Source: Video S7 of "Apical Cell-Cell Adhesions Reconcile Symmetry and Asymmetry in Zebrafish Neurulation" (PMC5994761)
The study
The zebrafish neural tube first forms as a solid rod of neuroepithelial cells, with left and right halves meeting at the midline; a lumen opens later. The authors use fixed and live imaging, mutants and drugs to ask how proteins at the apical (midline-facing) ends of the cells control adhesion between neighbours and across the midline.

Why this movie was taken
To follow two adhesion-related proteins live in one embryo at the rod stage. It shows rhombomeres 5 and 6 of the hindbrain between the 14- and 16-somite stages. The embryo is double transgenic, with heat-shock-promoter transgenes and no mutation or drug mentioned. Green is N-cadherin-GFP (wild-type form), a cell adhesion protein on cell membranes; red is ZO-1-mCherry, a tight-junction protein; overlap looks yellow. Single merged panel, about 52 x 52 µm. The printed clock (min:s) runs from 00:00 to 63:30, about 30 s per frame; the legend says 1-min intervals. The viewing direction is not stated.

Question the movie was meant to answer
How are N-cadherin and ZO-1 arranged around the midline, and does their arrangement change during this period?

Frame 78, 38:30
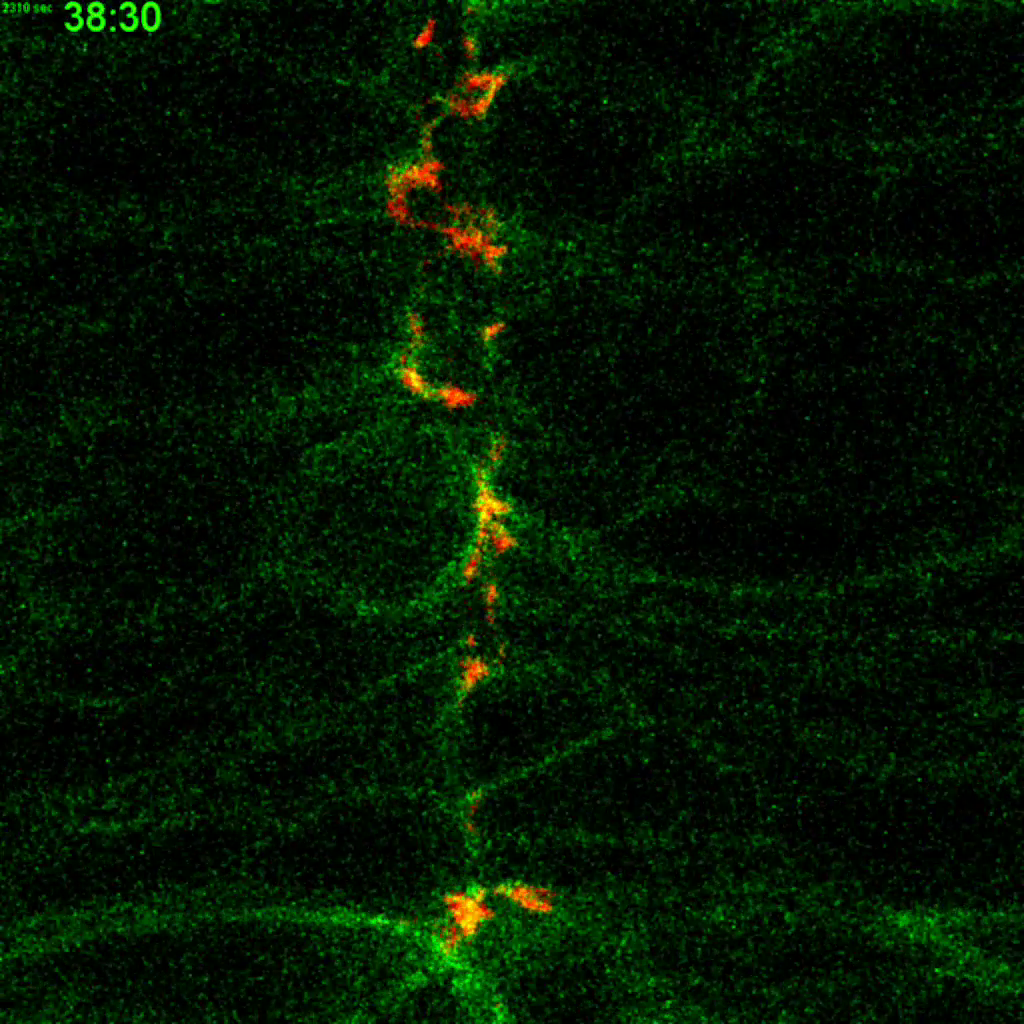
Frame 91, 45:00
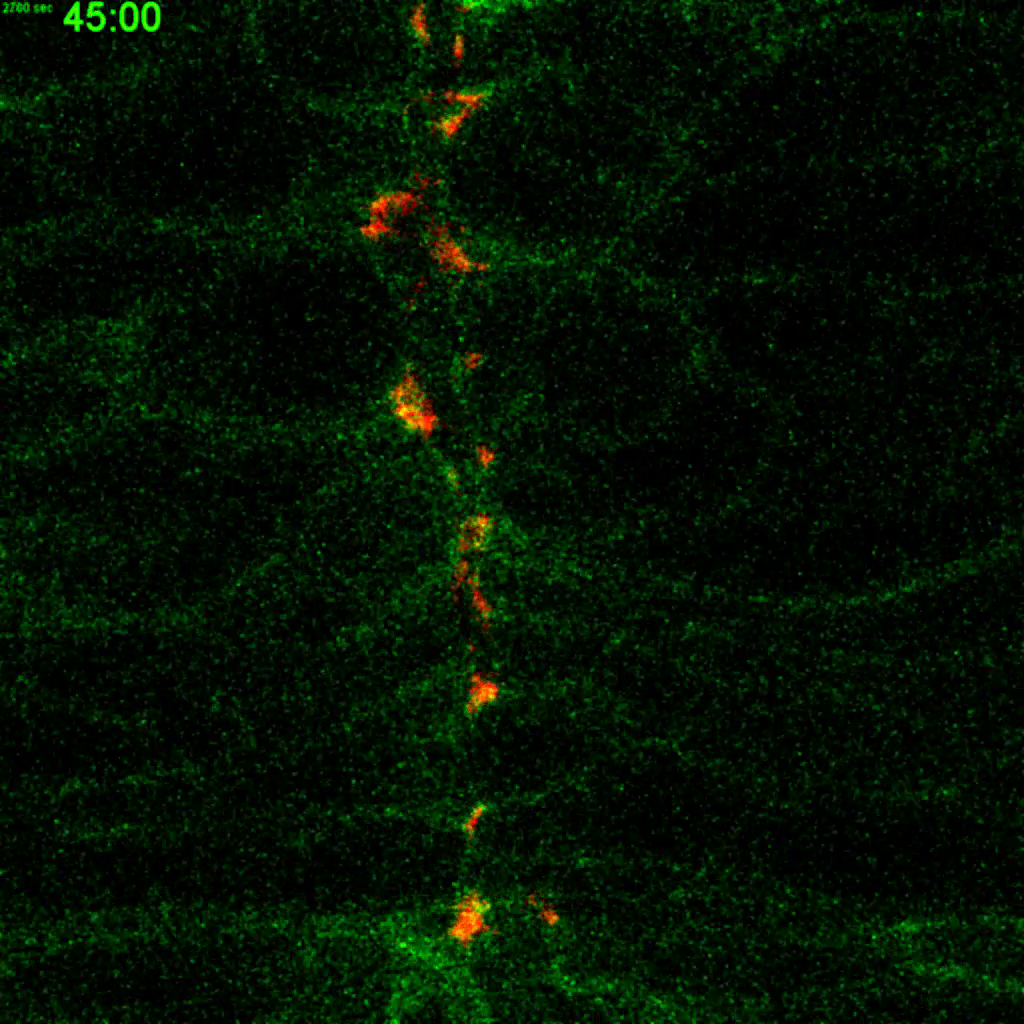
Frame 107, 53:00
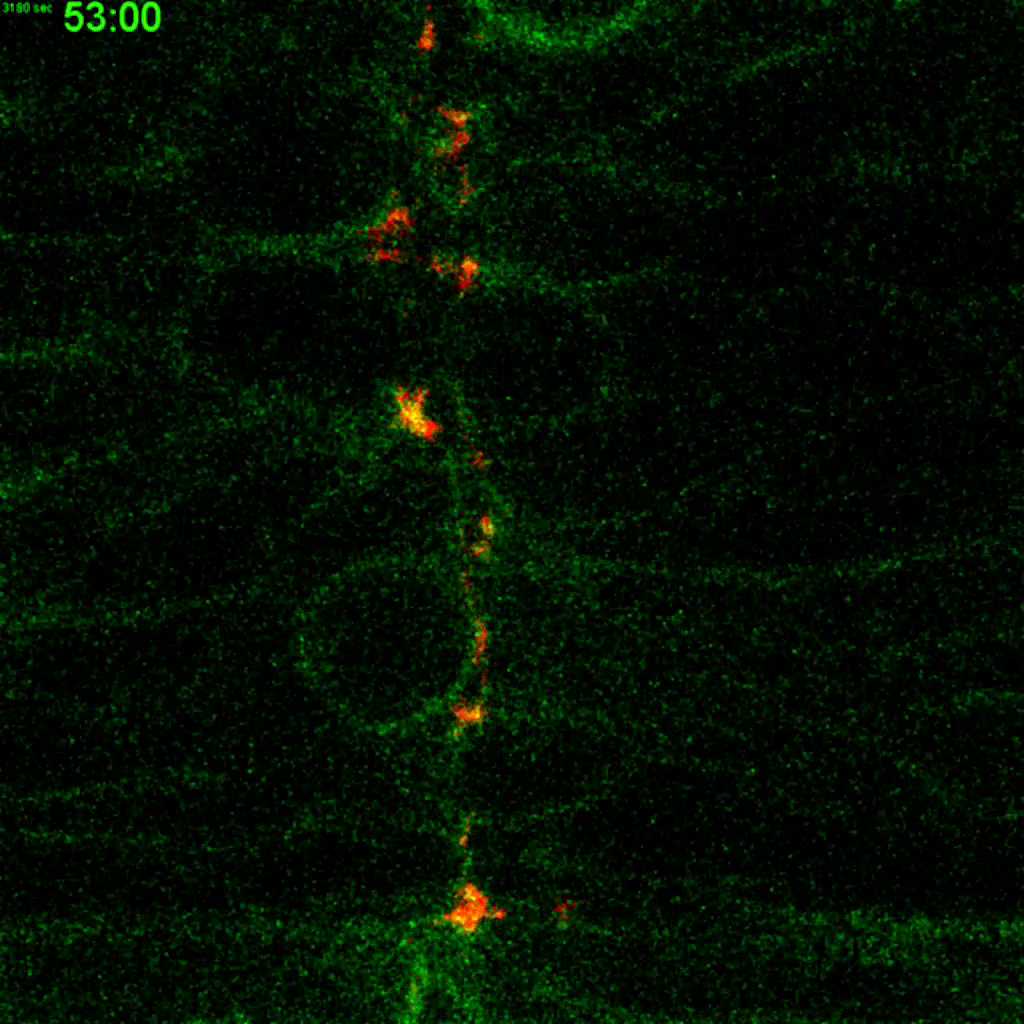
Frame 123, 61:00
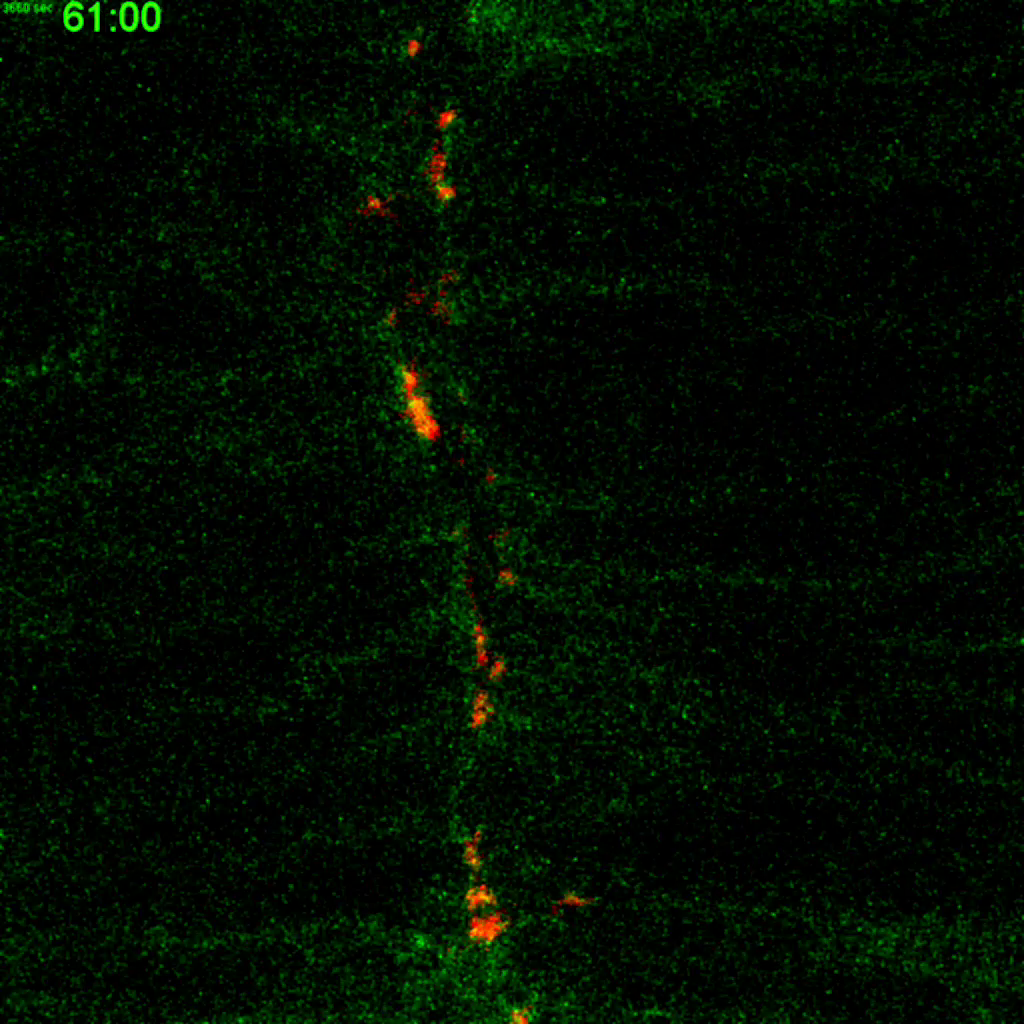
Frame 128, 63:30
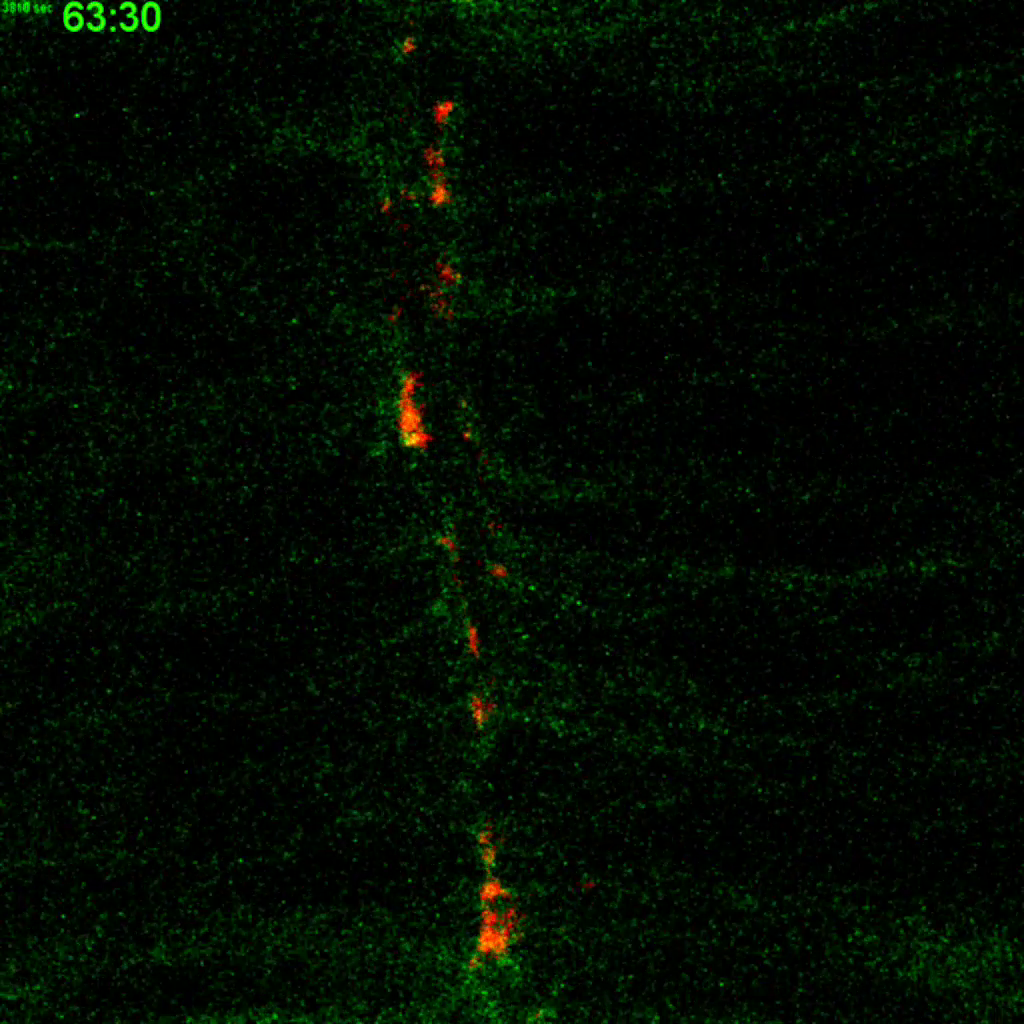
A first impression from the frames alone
One junction band resolves into two rows, and little N-cadherin remains between them by the end. Seen: both proteins, nearly one band at 42:00, lie in two lines about 0.8 µm apart at 45:00 and 1.4 µm at 50:00; by 63:30 two rows are about 2.3 µm apart over a short stretch with little N-cadherin between. No cavity can be made out. Inference: adhesion across the midline may be selectively removed while each side keeps its own junction row, so release would precede lumen opening. A tilted ring and overall N-cadherin dimming are real alternatives.

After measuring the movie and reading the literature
Midline junction line splits into two rows
In one patch of one fish embryo's neural rod, a line of cell junctions at the midline parts into two rows about 2 µm apart with little adhesion protein left between them, an event the authors themselves point to in this movie.

What could not be tested comes first. There is one embryo, one optical plane and no left/right label, so the movie cannot prove which side each junction row belongs to, nor that adhesion protein was actively removed.

The zebrafish neural rod must turn a solid midline, where left and right cells adhere, into two surfaces facing a lumen. The first reader saw one junction band become two rows with little N-cadherin between them.

That is real in the one patch followed. ZO-1 and N-cadherin both fork at about frames 75-85. ZO-1 spacing grows from 0.84 to 2.07 µm and N-cadherin spacing from 1.29 to 2.61 µm. The gap dims 7-fold while lateral membranes dim 2-fold, and the rows stay about three times as bright as lateral membrane, so general dimming does not explain the rows. By eye, each row meets membranes on its own side.

Along the seam the picture is mixed. N-cadherin is paired in 1-2 of 11 windows up to frame 85 and in 5 of 11 at frame 125, which fits segregation. ZO-1 pairs were commonest at the start, 6 of 11, fell to 0 at frame 85 and reached only 3 of 11 at the end. In the same window, strands 1.9 µm apart early on had first come together. The stretch just below does not end as two equal rows.

Selective removal is not established. From frame 96, two blurred lines explain the profile with no central pool, and the line's total N-cadherin relative to lateral membrane ends where it was at frame 60 (5.85 versus 5.92). At frame 84 a central band is favoured, which leaves removal possible.

The source paper reports the event outright. Its legend says a single jaggy line becomes two midline-flanking planes, and the Results cite this movie for it. Fixed tissue shows N-cadherin on opposing faces at 14 somites and mostly gone by 18. Endocytosis inhibitors retain it and often prevent segregation, the test the reader proposed. Opposing adhesions are lost even when lumen inflation is blocked. Symonds and colleagues later described release of contralateral adhesions while ipsilateral belts form.

No other movie opened covers this period. What is left as new is a time course for one patch, so the finding is real but already the movie's stated point, and I score it low.

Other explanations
1. Rows that already exist move beyond the blur, with no selective removal: 0.5 as the whole cause of the darker gap. For: from f96 on, two Gaussian lines fit with no central component (centre 0.0, dBIC -3.7), and line total/lateral ends where it was at f60 (5.85 vs 5.92). Against: at f84 a central band is favoured (centre 42.9, dBIC 19.5), and line total/lateral falls from 7.85 at f84; skirts of unresolved rows could mimic that band.
2. General N-cadherin dimming or bleaching: rejected as the cause of two rows (gap/lateral 3.47 to 0.95 while row/lateral stays near 3); it does explain the overall green loss.
3. One tilted apical ring, or different cells entering the plane: 0.2. For: early loops of this size, tissue drift of about 97 px, converging earlier strands. Against: opposite-side membrane attachments by eye.
4. Noise: rejected (bootstrap).

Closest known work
PMC5994761 (source, opened): same movie, same event, same proposed mechanism and the endocytosis test. Left as new: only a spacing and intensity time course for one patch. PMC7774892 (Symonds 2020, opened in passages): nearest other paper; Mpp5a and Rab11a build ipsilateral belts while releasing contralateral adhesions, needed for midline lumen opening; same principle, with Pard3 and Cdh2, and offset rather than face-to-face contacts. PMC11550478 (abstract only): junctional proteins flow outward from forming apical surfaces in zebrafish; related logic, via Rasip1.

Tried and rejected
Whole-cluster count of double rows showed no rise; it finds early pairs, but its fixed threshold loses dim late ZO-1. Fixed-ROI peak picking was noisy late on, replaced by two-Gaussian fits. A scan of 11 windows with relative thresholds replaced my first claim that the split is confined to this patch: N-cadherin is paired in 5 of 11. A three-component fit and a line-total ratio were run to test selective removal and did not establish it. Literature searches: checks.

